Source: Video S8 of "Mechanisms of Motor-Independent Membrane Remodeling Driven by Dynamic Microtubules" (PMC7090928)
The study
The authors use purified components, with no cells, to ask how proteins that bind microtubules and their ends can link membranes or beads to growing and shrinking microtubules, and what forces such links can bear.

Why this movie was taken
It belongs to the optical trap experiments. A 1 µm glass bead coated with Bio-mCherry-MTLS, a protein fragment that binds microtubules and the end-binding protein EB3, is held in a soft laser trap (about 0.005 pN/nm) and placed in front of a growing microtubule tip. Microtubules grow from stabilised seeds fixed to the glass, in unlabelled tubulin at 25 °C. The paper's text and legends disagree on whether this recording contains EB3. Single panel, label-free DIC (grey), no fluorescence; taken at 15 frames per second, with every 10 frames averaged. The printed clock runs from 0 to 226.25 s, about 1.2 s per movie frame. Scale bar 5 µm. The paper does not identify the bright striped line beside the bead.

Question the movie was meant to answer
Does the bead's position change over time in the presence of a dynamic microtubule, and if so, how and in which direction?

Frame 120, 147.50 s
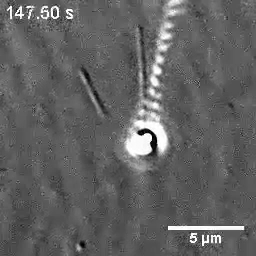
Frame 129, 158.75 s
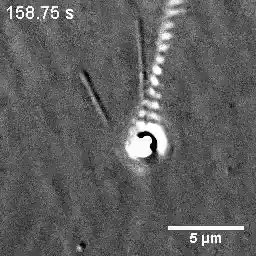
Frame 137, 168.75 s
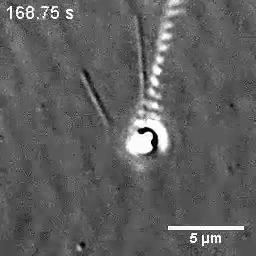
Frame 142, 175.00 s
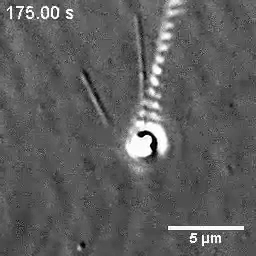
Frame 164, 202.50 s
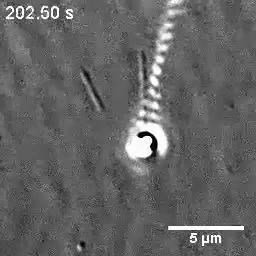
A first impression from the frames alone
The bead makes three inward moves while the glass is still, as if a hidden shortening end pulled it. Seen: the bead's body, rim and halo shift together toward the microtubule by about 0.17 µm (141 s), 0.30 µm (166-169 s) and 0.30 µm (218-220 s), while the surface speck stays put. Neither visible microtubule end shortens at those moments in a way that explains the moves. Known: a shortening tip can pull a multivalently bound bead against a trap. Inference: MTLS holds an end hidden in the glare, with nominal loads of 0.8-1.5 pN. Recurrence on one bead would mean the coat keeps or regains its grip through several cycles. The tip is never seen, so trap or height changes remain open.

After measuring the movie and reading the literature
Trapped bead tugged three times by hidden microtubule
A protein-coated bead in a weak laser trap jumps three times toward a microtubule while the glass stays still; one of the three jumps closely matches a trace the authors already printed and put down to a shrinking microtubule end, which itself is never visible.

A glass bead coated with a microtubule-binding protein sits in a weak laser trap, with a microtubule end hidden in its glare. Does it jump toward the microtubule three times, and what pulls it?

Untested first: the end is never seen, and there is no trap log or uncoated bead. All talk of shortening is inference.

The three jumps are real. Registration gives 138, 267 and 284 nm, and the bead's lower edge agrees. A search for fast inward drops finds these three in the last 84 frames and none in 57 early frames. The speck moved at most 11 nm, and the microtubule shaft no more than in quiet frames. Bright area fell 11-19% each time, so the bead probably also tilts or moves in height.

The visible ends are not responsible. None of four clear collapses, two of the far end and two of a neighbour, came with an inward move, though in the early two the bead may have been unattached.

One jump is already in print. The Figure 7D trace shows a slow push, a drop marked 'Catastrophe', and a hold near -170 nm. It fits the second jump best (r=0.985, 16 nm residual), but only with a 34 nm offset; without it the third fits equally well. The second is favoured by the rise before the drop (83 nm, against 11 and 19) and by the stills, which show the longer microtubule. That detector reading makes stage and trap shifts poor rivals for this jump. It also suggests EB3 was present and the legend's '7E' is a slip.

For the first and third jumps, a hidden shortening end is the best reading by likeness only. Two facts count against a simple version. The holds, nominally 0.7-0.9 pN, lie below the printed shortening forces of about 1.6-10 pN, so shortening must have stopped early. And the first jump ends in a 71 nm outward step in one frame, more like slipping or release. Only the second shows a return resembling steady regrowth, so repeated catch and rescue is supported by one of three.

Volkov and colleagues described pull, stall, then snap-back or rescue with gradual return for NDC80 beads. What remains is recurrence on one MTLS bead, not found in the source text, figure 7 or supplement text. The source reports membranes staying on a tip through growth and shrinkage.

Verdict: observation confirmed, three of three; cause partly supported; one already printed. Low interest.

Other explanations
1. Stage or camera drift: against, speck at most 11 nm, shaft inside null range. Under 2%.
2. Trap or laser shift: for event 2, against, because 7D records about -170 nm relative to the trap: 3%. For events 1 and 3 only the still stripe speaks against it, and the stripe's origin is unknown: about 7%.
3. Height or focus change alone: for, bright area falls 11-19% in 3 of 3; against, lower edge moves with the body, and 7D shows lateral signal in 1 of 3. About 6%.
4. Visible end or neighbour pulling: against, 0 of 4 collapses gave a move. Under 2%.
5. Slip or rebinding along the lattice without shortening: for, event 1 jumps 71 nm outward in one frame, holds are below typical shortening forces, and 7E has back-and-forth motion; against, these hold for seconds and are few. About 5% for event 2, 12% for events 1 and 3.
6. Compression artefact: against, shifts persist and event 2 is away from refreshes. Under 2%.

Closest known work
PMC5940359 (Volkov 2018, opened at matching passages): the nearest. NDC80-coated glass beads are pulled by shortening ends, stall about 1.5 s, then snap back or rescue the microtubule and move back gradually with growth; one bead without trap loading follows regrowth until a second shortening. Same sequence; coupler differs (MTLS with EB3). Left as new: only recurrence of pulls on one trapped MTLS bead, unpublished but expected.
PMC7090928 (source, opened): prints 1 of the 3 moves, and reports membranes holding a tip through growth and shrinkage (Figure S4G legend).
PMC9675032 (abstract) and PMC5515574 (abstract), not opened: beads held against shortening ends or curling protofilaments.

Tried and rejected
Upper-rim edge (merged with fringes). Speck tracking before frame 99 (stage moves). The hold at frames 89-97 as a fourth pull (stage moving). Push before every pull: rejected, marked in only 1 of 3. Shaft bending as a sign of tension: no shift beyond null. Polarity from growth rates: the far end grew at roughly 45 nm/s, but tip finding had many misses and the bead-side end is hidden, so not assigned. Matching 7D by residual without offset: does not separate events 2 and 3.

